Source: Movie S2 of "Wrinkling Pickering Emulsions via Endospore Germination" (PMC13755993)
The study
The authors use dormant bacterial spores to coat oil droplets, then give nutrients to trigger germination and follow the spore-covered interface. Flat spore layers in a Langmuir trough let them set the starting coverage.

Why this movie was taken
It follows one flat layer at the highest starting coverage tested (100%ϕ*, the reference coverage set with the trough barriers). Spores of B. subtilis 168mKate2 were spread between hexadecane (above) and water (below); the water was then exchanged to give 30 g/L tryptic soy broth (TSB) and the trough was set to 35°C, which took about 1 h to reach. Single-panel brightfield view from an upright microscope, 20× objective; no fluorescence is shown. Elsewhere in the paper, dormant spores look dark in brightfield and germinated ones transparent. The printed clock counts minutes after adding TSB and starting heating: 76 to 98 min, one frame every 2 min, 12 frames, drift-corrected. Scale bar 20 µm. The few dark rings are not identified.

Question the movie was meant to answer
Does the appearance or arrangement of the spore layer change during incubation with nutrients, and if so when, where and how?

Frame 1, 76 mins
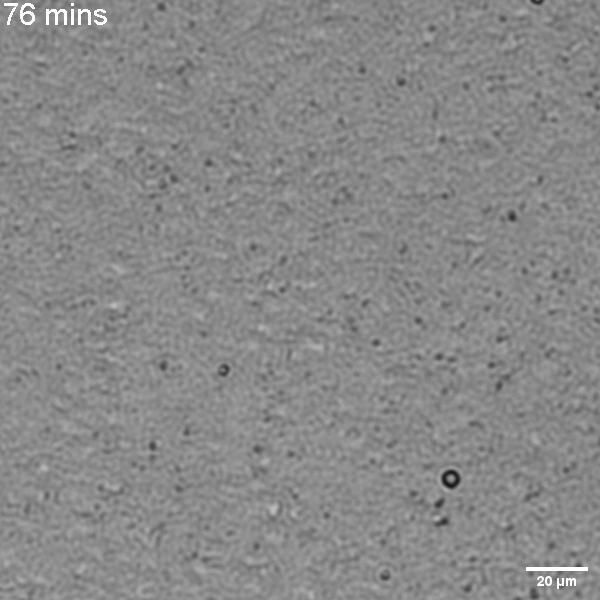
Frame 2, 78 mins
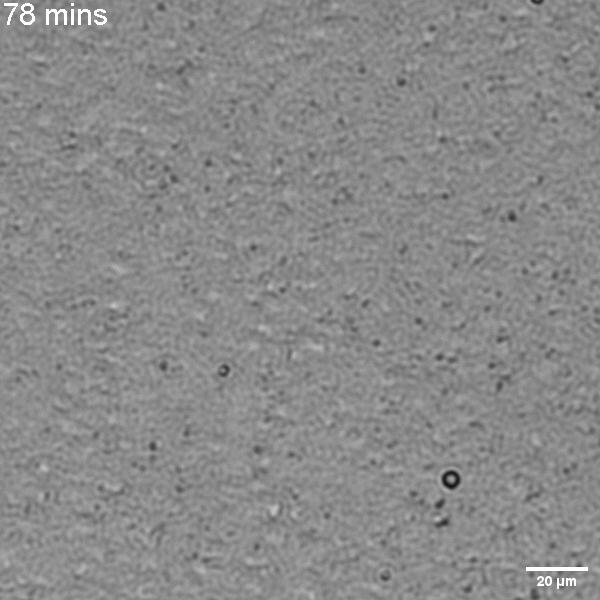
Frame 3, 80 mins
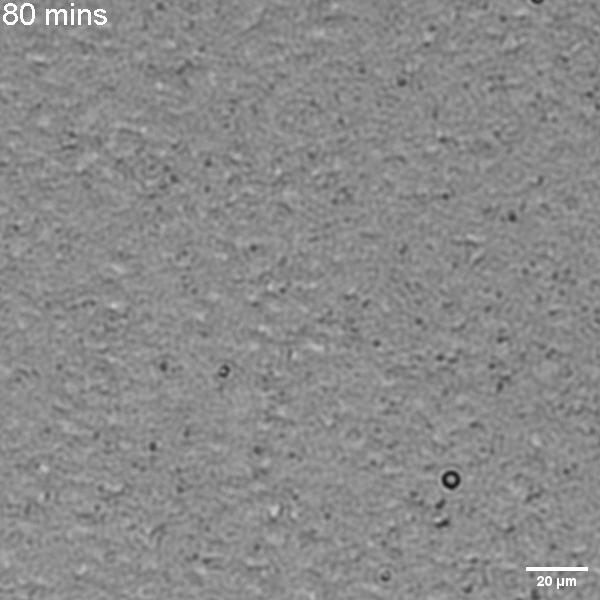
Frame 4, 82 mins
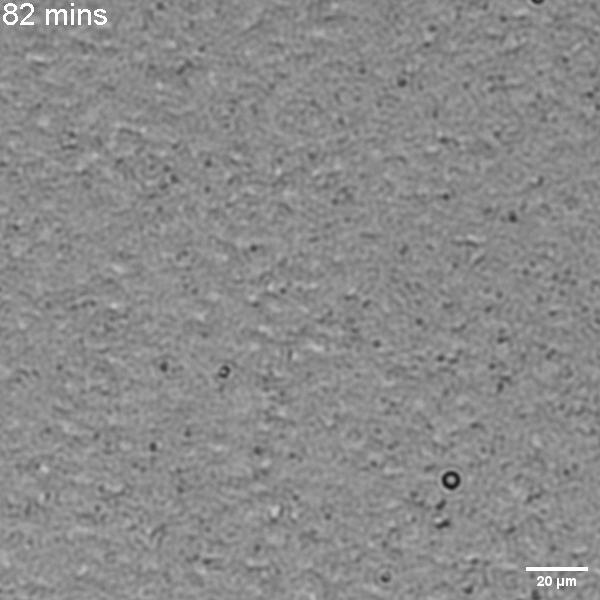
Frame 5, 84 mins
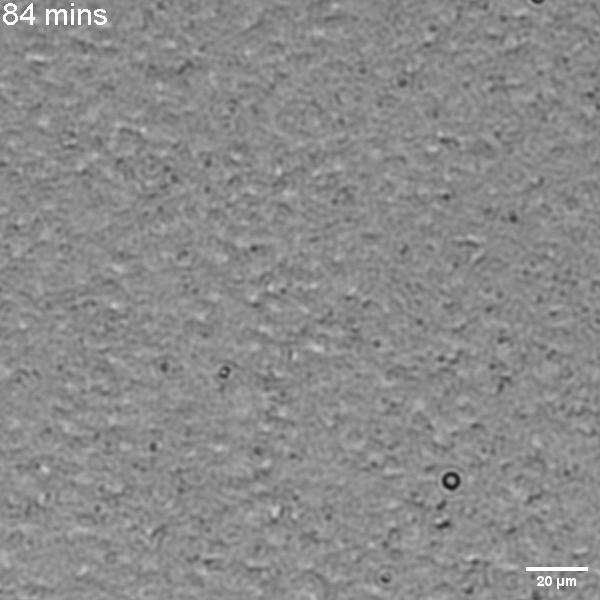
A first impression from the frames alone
A fixed pattern of relief deepens in place across the spore sheet and about doubles in contrast. Frames: a nearly featureless layer at 76 min becomes a mottled sheet of pale crescents and curved dark edges at 98 min. Marks faint early keep their positions and strengthen, with a spacing of several spore widths (about 6-13 µm in my notes). Established: a confined elastic sheet under compression can select a buckling pattern and amplify it. Inference: the spore layer acts as a solid-like skin that slowly buckles out of plane, probably because hidden germinated spores swell and cannot spread. Focus change, adsorbed TSB peptides or early outgrowth remain alternatives.

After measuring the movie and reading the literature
Spore sheet wrinkles in place; focus exaggerates it
In one filmed field, a packed layer of germinating bacterial spores between oil and water develops a fixed wrinkle-like pattern that strengthens, as the authors report, but part of the contrast doubling comes from a shift in focus, and the patch also spreads sideways by about 2%.

No height map, germination-defective spores, fixed-focus series or second field was available, so cause and height are untested. Main Figs 4 and 5 could not be opened.

Bacterial spores packed at an oil-water boundary were given nutrients; 22 minutes are shown. The first reader saw a fixed relief pattern deepen everywhere. In this one movie that is real. Layer contrast rises 1.86-fold, in 10 of 11 steps, and 2.4-fold in the 6-13 µm band, in 5 of 5 regions. After registration, first and last frames correlate 0.55, against about 0.01 for a shifted control. The spacing is 7.4-8 µm from 80 min on. Dark-dot depth stays constant, so display scaling is not the cause.

The amount needs correcting. Movie S1, a focus series, shows the relief almost vanishing near focus and reversing beyond it. It covers the same field: its +8 µm plane matches the 86 min frame at r=0.999 for relief and 0.992 for fine detail. A dark ring, the same drop in both movies, gives a focus gauge and moves from +6 µm to +8 or +10 µm; the layer also jumps by one plane. I infer that genuine change is about 1.7-fold on this reading. With a fixed display gain the ring suggests a larger shift, and the worst case leaves only 1.2-fold. "Doubling" is therefore not a measure of wrinkle height.

The match exposes a labelling conflict. Movie S1 is described as 108 min, yet one plane is the image clocked 86 min in Movie S2. One time is wrong or counts from a different zero; I cannot tell which.

The paper reports the main finding. It attributes wrinkling to swelling spores and uses this movie for flow analysis. Fig. S2 plots the growing peak at constant length, and the reported spacing is 7.4 µm. Coverage dependence, confocal droplets and the 4 °C control favour buckling. A refractive-index mosaic with little height is not excluded.

One measured feature I did not find in the paper is net spreading. Tracking 377 landmarks gives 1.3% vertical and 0.7% horizontal expansion, steady in time and present in 10 of 10 sub-regions. Refocusing does not mimic it. Outward pushing by swelling spores is one possible cause; trough-scale flow is another.

Other bacterial films wrinkle under growth or imposed compression. The observation is confirmed, already in its source, and overstated by focus.

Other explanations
1. Focus drift alone makes the pattern grow: about 0.1. For: refocusing about 4 µm reproduces the changes in skew, sharpness ratio and directional gradient; both gauges show a shift; the extreme case explains nearly all growth. Against: free-gain matching leaves about 1.7x; correlation with the stack falls on both sides of 86 min, so the texture itself evolves; Fig. S2A, at a more defocused plane, also grows, though that plane could drift too.
2. Refractive-index or thickness mosaic from patchy germination, without buckling: about 0.1. For: it would look similar in brightfield. Against: spacing of several spores, and no pattern at 80% coverage although 82% germinated.
3. Adsorbed TSB peptides: about 0.02. The 4 °C TSB layer shows no wrinkles, but temperature differs too.
4. Early outgrowth: about 0.02. No elongating rods noticed by eye; not measured.
5. Display rescaling as sole cause: about 0.01. Dark-dot depth stays at -28 to -30 and the ring minimum changes only from 31 to 42, in the direction of less contrast.

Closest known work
PMC13755993 (opened, source paper) is the nearest: same movie, finding and explanation. Left as new: the focus correction, the clock mismatch, and net dilation of this one field.
PMC8157956 (opened by passages): Vibrio cholerae pellicles under mineral oil buckle under growth stress, with about 600 µm primary wrinkles and then finer ones. Same: bacteria at a liquid interface buckle by self-generated compression. Differs: matrix-rich film, many hours, changing wavelengths.
PMC5736630 (opened by passages): Pseudomonas films at hexadecane-water wrinkle when oil is withdrawn. Same interface; compression is external.
PMC9561665 and PMC13557093 (search abstracts only): matrix control of pellicle wrinkling; wrinkling of compressed molecular monolayers.

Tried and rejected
Raw frame correlation as the test of a fixed pattern: misleading (0.24) until drift and strain were removed. Matching contrast statistics to the stack alone: cannot separate growth from focus. The first ring tracker failed and its next fits drifted off centre; a mask-centred version was used. One tile-matching run returned no output; a lighter version worked. A single corrected growth figure of 1.7x: widened to 1.2-1.7x because the ring's focal plane depends on the assumed gain. Scale bars disagreed by 7% between movies by my pixel count, but registration shows nearly equal scale. Stronger vertical texture is not taken as directional wrinkling because that gradient changes with focus.

